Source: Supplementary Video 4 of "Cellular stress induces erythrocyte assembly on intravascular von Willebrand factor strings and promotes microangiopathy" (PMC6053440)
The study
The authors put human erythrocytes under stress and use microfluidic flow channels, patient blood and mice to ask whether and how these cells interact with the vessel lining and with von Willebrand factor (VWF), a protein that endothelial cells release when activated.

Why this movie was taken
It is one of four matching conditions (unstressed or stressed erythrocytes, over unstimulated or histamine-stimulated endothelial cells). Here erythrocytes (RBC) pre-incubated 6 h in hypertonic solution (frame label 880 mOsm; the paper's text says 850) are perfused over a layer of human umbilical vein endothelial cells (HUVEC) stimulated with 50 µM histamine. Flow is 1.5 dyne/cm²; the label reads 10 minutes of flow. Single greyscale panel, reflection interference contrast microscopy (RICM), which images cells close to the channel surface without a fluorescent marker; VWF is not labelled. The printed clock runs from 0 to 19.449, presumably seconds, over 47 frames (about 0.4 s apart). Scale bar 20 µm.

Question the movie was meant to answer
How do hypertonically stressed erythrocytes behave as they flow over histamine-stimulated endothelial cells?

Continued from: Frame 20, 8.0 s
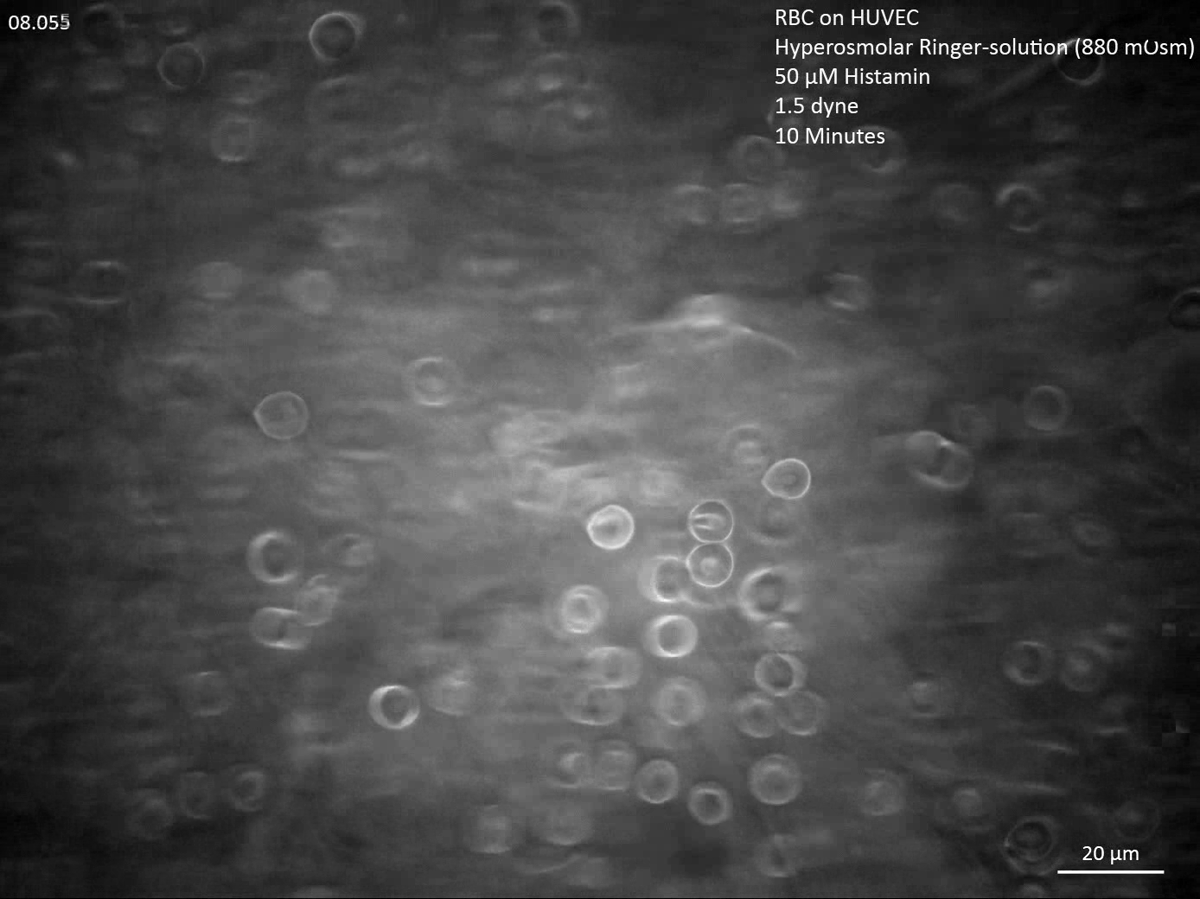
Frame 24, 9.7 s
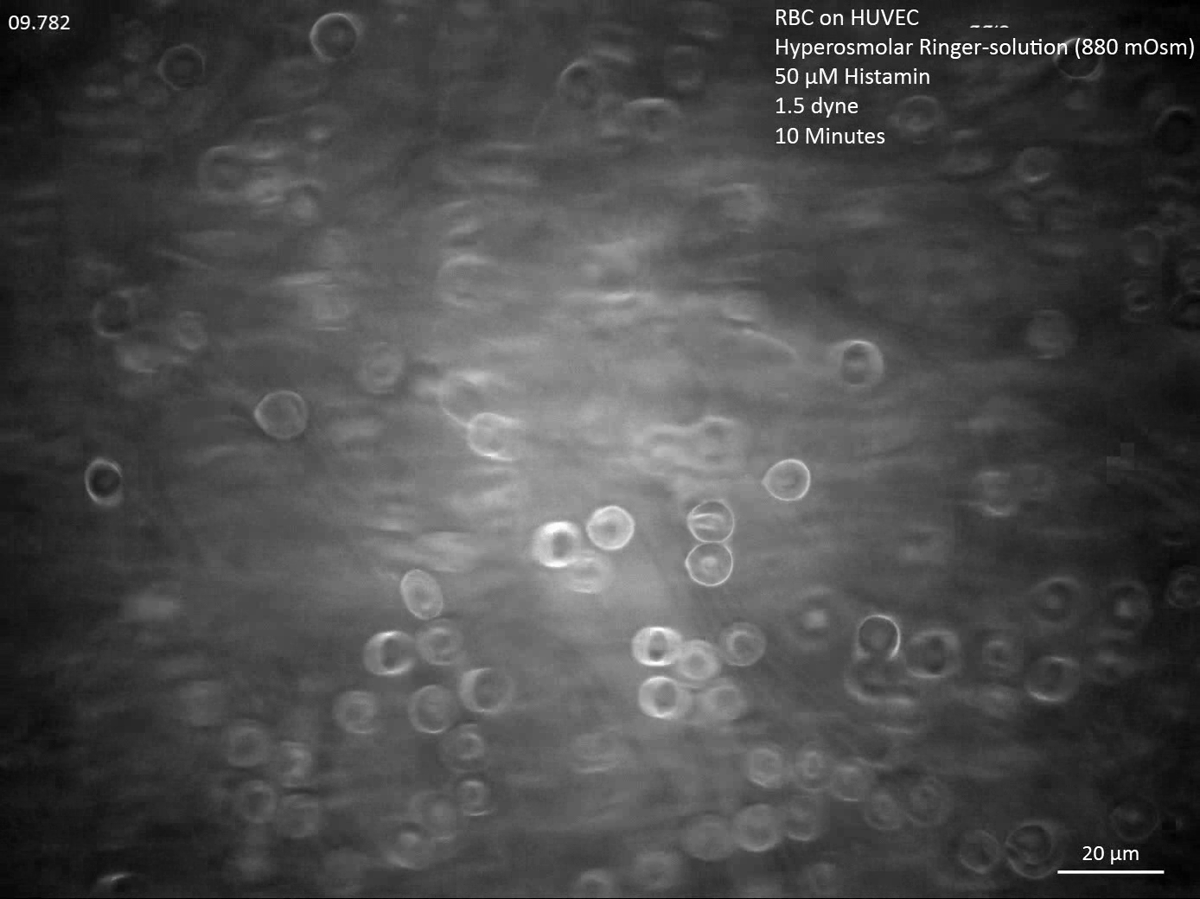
The endothelium still holds the same erythrocytes, now for nearly 10 s, and may be briefly gripping another. An oval, tilted cell upstream of the single held cell advances by uneven steps, if tracked correctly, and covers only about 1 µm in the last 0.46 s, while nearby cells move about 12-16 µm. No arrested cell blocks its path, so a short-lived bond to the endothelium explains this better than obstruction; its tilt would fit a cell held at one edge. Tumbling could look similar, and only continued arrest would show capture.

The queue against the pair's lower cell has cleared and its upstream point is evident again. This supports the idea that neighbours shielded it from drag, although their overlap may also have hidden the point. Other passing cells touch the tapered cell and the single held cell without dislodging either. The contacts that ended were brief, and a thick-rimmed cell and its companion have only just reached the single held cell.

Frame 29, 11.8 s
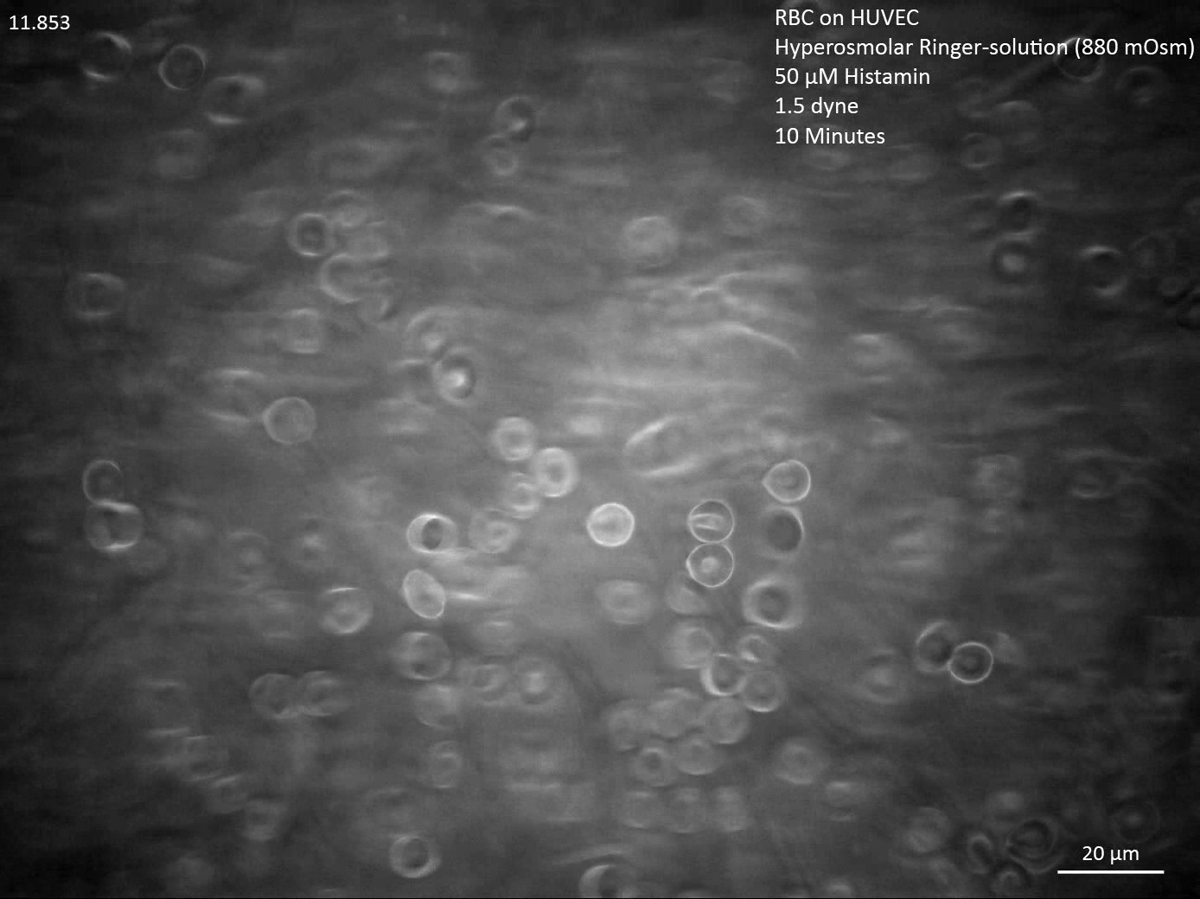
The endothelium keeps one new erythrocyte and loses another. The oval, tilted cell upstream of the single held cell has stayed within about 0.5 µm for 2 s while others streamed past. That rules out the tumbling I had considered and supports lasting attachment, although it may still detach. The thick-rimmed captive at the field's side margin, held for about 3.8 s, vanished from its site between 10.1 and 10.6 s, just after a passing cell overlapped its edge. Its attachment was therefore lasting but not permanent, and a collision may have broken it.

Another thick-rimmed cell shows contact without capture: it is deflected around the single held cell, then around the pair's lower cell, slowing to about 6 µm per frame at each and regaining about 12 µm per frame once clear. A thin-rimmed cell downstream of the pair, if tracked correctly, advances by uneven steps of about 1-5 µm. This fits bonds repeatedly forming and breaking near the wall, although collisions could contribute.

The pair, single and drawn-out cells hold for nearly 12 s. The tapered cell slips about 1.6 µm downstream at the end but stays, so its anchor probably stretched or partly gave way.

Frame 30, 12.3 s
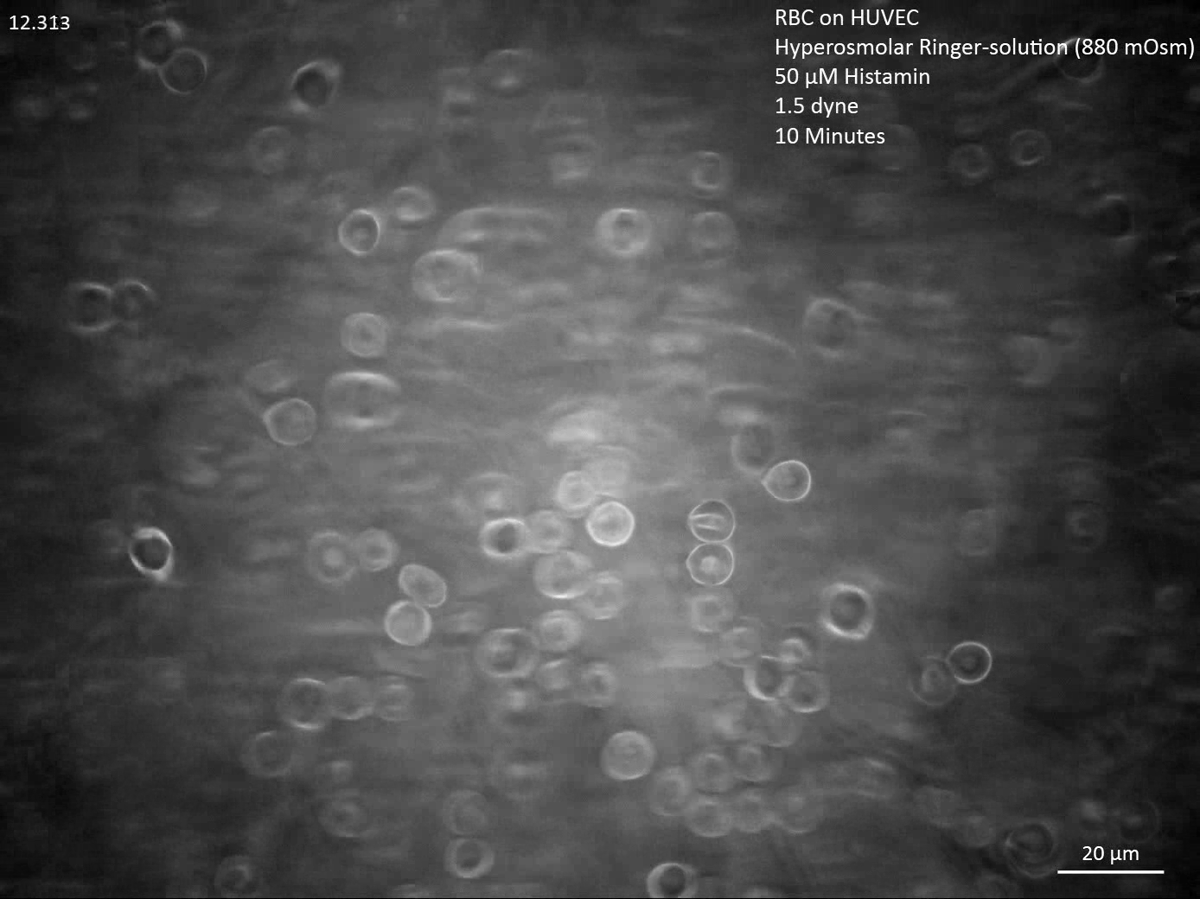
The endothelium keeps its newest captive, and a collision now tests its anchor. The erythrocyte that was just upstream, if matched correctly, advances about 12 µm and strikes the oval cell's flank. The oval cell moves roughly 1.5 µm, mostly across the flow, and its long axis swings toward the flow direction, yet it is not carried downstream. That fits a cell pivoting on a small attachment rather than one glued down over a broad area, although the incoming cell could also be supporting or hiding part of it.

The thin-rimmed cell downstream of the pair, which had been creeping unevenly, does not move over this interval. Its latest bonds may be holding longer, but 0.46 s cannot distinguish a pause from arrest.

The pair, single and drawn-out cells hold past 12 s. The tapered cell stays where it slipped, so its anchor has not continued to give way. Other erythrocytes now close in beside the single held cell after steps of about 10-14 µm, with no sign yet that they are captured.

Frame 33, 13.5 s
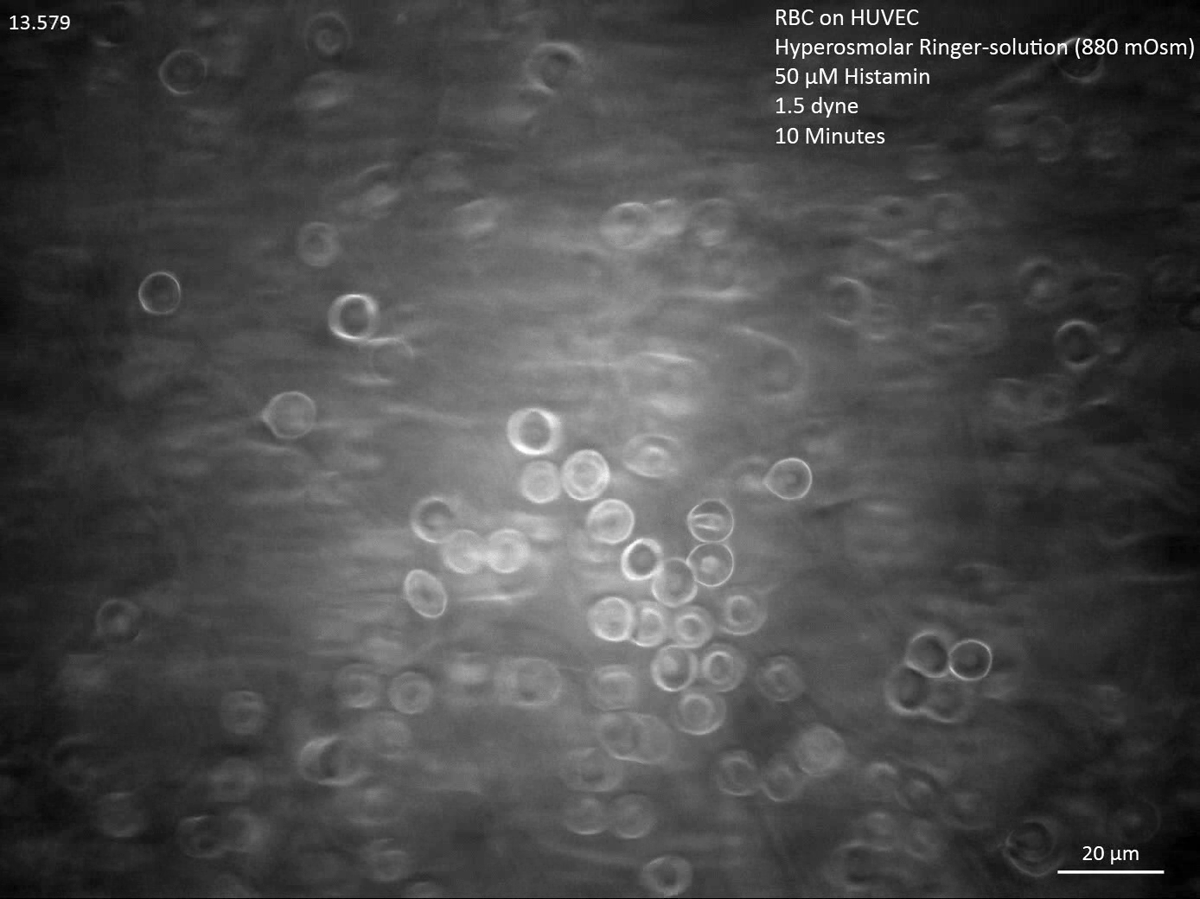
The endothelium probably arrests another erythrocyte, far upstream near the field's edge. The cell arrives between 12.3 and 12.7 s, then stays within about 0.5 µm for 0.9 s while neighbours advance 7-10 µm per frame. Its rim changes from thick to thin and crisp, perhaps as it settles closer to the surface. No held cell blocks it, so a bond is likelier than obstruction, though still young.

The oval cell swings back once its collider leaves, moving about 1.6 µm across the flow as its long axis turns crosswise again. This reversible pivot supports a small, flexible attachment that survived the impact.

The thin-rimmed cell downstream of the pair has now stayed put for about 1.7 s, so its creep has become arrest, and it holds as three cells crowd against it. Another crowd slows to 4-5 µm per frame between the single held cell and the pair's lower cell, as expected of obstruction. The established captives all remain, including the tapered cell, which has slipped no further.

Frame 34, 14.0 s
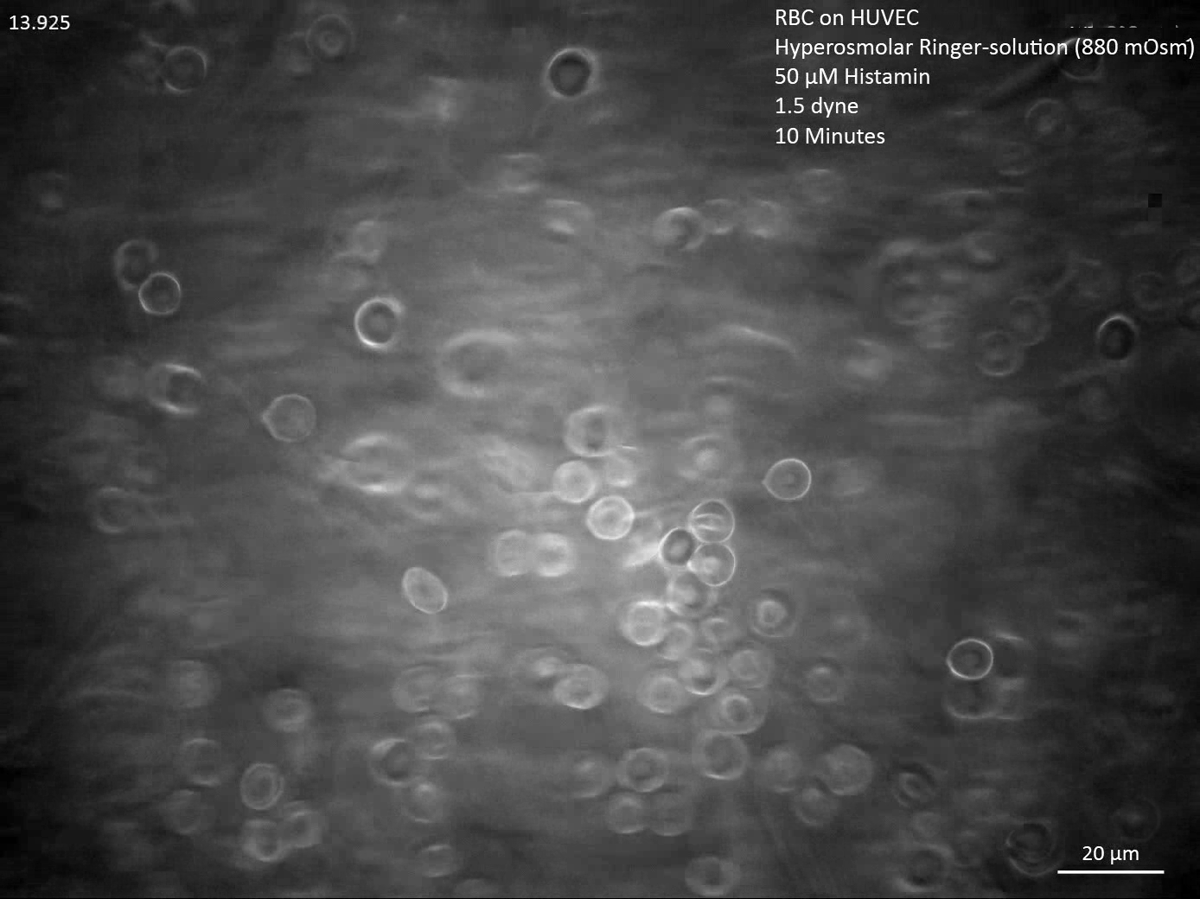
The endothelium keeps all its captives through another wave of collisions, and the thin-rimmed cell downstream of the pair passes a real test. The crowd pressing on it slides past by about 8-14 µm, if matched correctly, while it moves less than 0.5 µm. Its hold, now about 2 s, therefore outlasts the contacts and did not depend on neighbours wedging it in place.

A thick-rimmed erythrocyte advances about 7 µm and lodges in the upstream notch between the two cells of the pair. The pair does not yield, so its anchors probably carry some of the newcomer's drag as well. Nearby crowded cells move about 4-7 µm, against 9-11 µm for cells in clear lanes, as expected of obstruction.

The newest captive, far upstream, is touched at its flank by an arriving cell and stays put, strengthening the case for a bond. Elsewhere two isolated, crisply rimmed cells advance only 3-5 µm without touching a held cell; near-wall drag or brief bonds could explain this, but neither is arrested.

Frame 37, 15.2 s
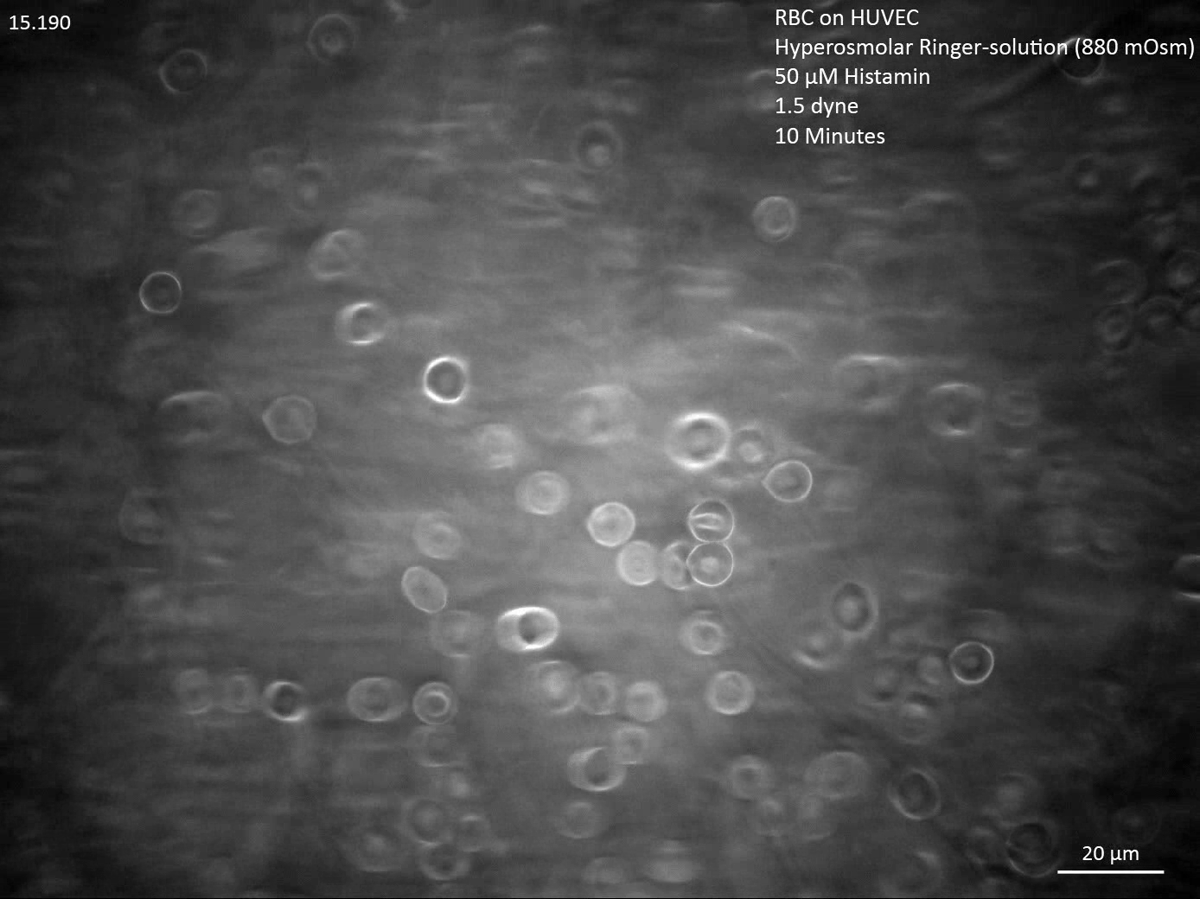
The endothelium's captives outlast another wave of collisions, and a new cell has arrested where one was lost. At the field's side margin an erythrocyte arrived about 13.6 s, crept about 1 µm, and has stayed within about 0.3 µm for the last 0.8 s. It sits less than 1 µm from the place an earlier captive left at 10.1-10.6 s. Reuse of one spot hints at a local patch of endothelium that stays sticky after releasing a cell, although two events could be chance.

The thick-rimmed erythrocyte lodged between the pair left within one frame. With it gone, the pair's lower cell shows its upstream point again, which supports obstruction for the newcomer and a persistent localised anchor for the cell it struck. Two cells travelling together advance about 9 µm per frame past the single held cell, then slow to 5-6 µm as the leader meets the pair's lower cell, while free neighbours cover 11-14 µm. The single held cell shifts about 1 µm across the flow and stays, as if on a short tether.

The oval, thin-rimmed and far-upstream captives have held for roughly 5, 3 and 2.5 s. Several fainter cells near the field's margins also stay put, so arrest is scattered over the monolayer rather than confined to one patch.

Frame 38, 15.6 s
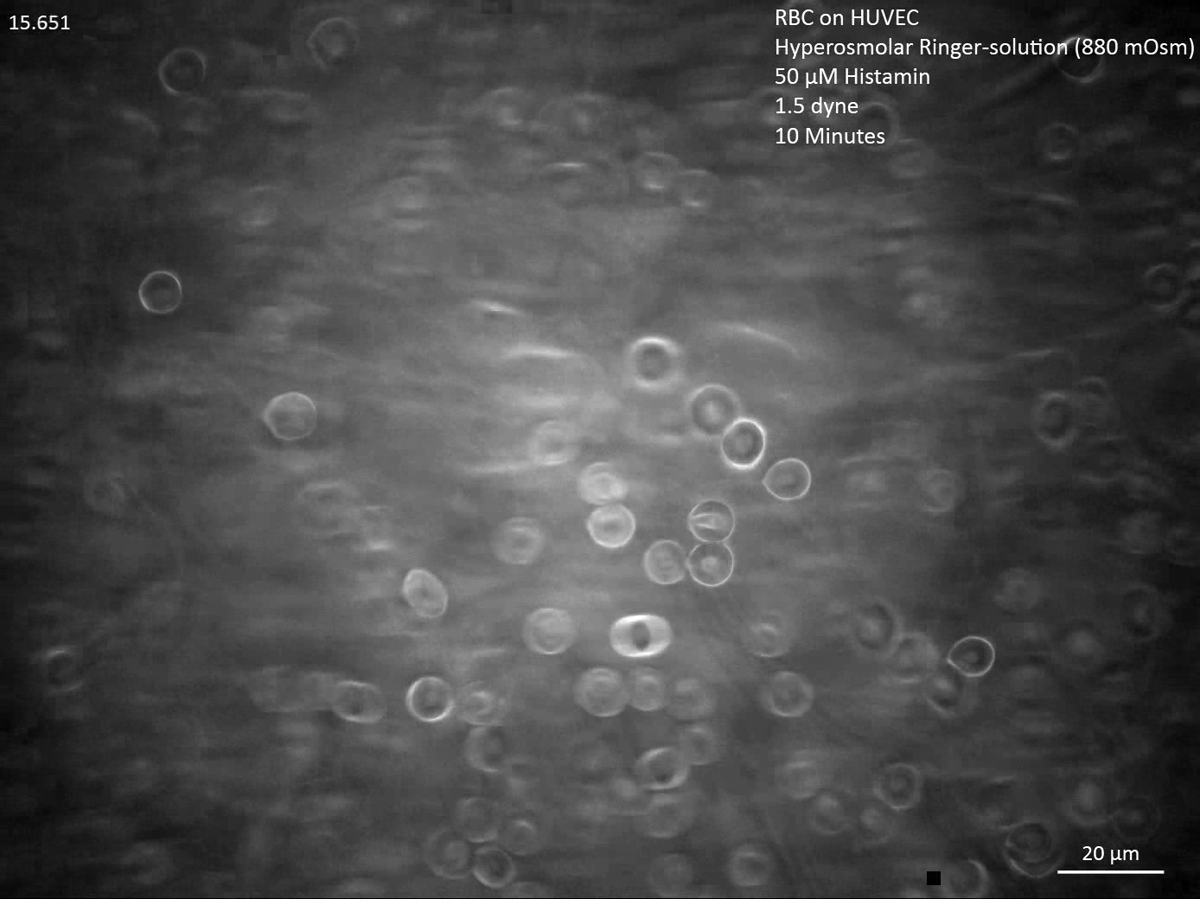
The endothelium's thin-rimmed captive downstream of the pair now shows how it is held. This erythrocyte, round in the previous frame, draws out to an upstream point and swings about 1 µm across the flow without being carried off. Drag is therefore probably concentrated on one small edge attachment, perhaps because weaker bonds elsewhere let go. The geometry now matches that of the drawn-out cell, and would fit a VWF string, another receptor or a pulled-out membrane tether. Nearby passing cells may have nudged it, and the point is only one frame old.

At the pair's lower cell the queue turns over. The leader is gone, and the follower creeps about 5 µm to take its place, while neighbours in clear lanes cover roughly 9-15 µm. This is again obstruction without capture. A bright, thick-rimmed cell advances about 21 µm, probably because it rides higher in faster flow. The other captives hold.

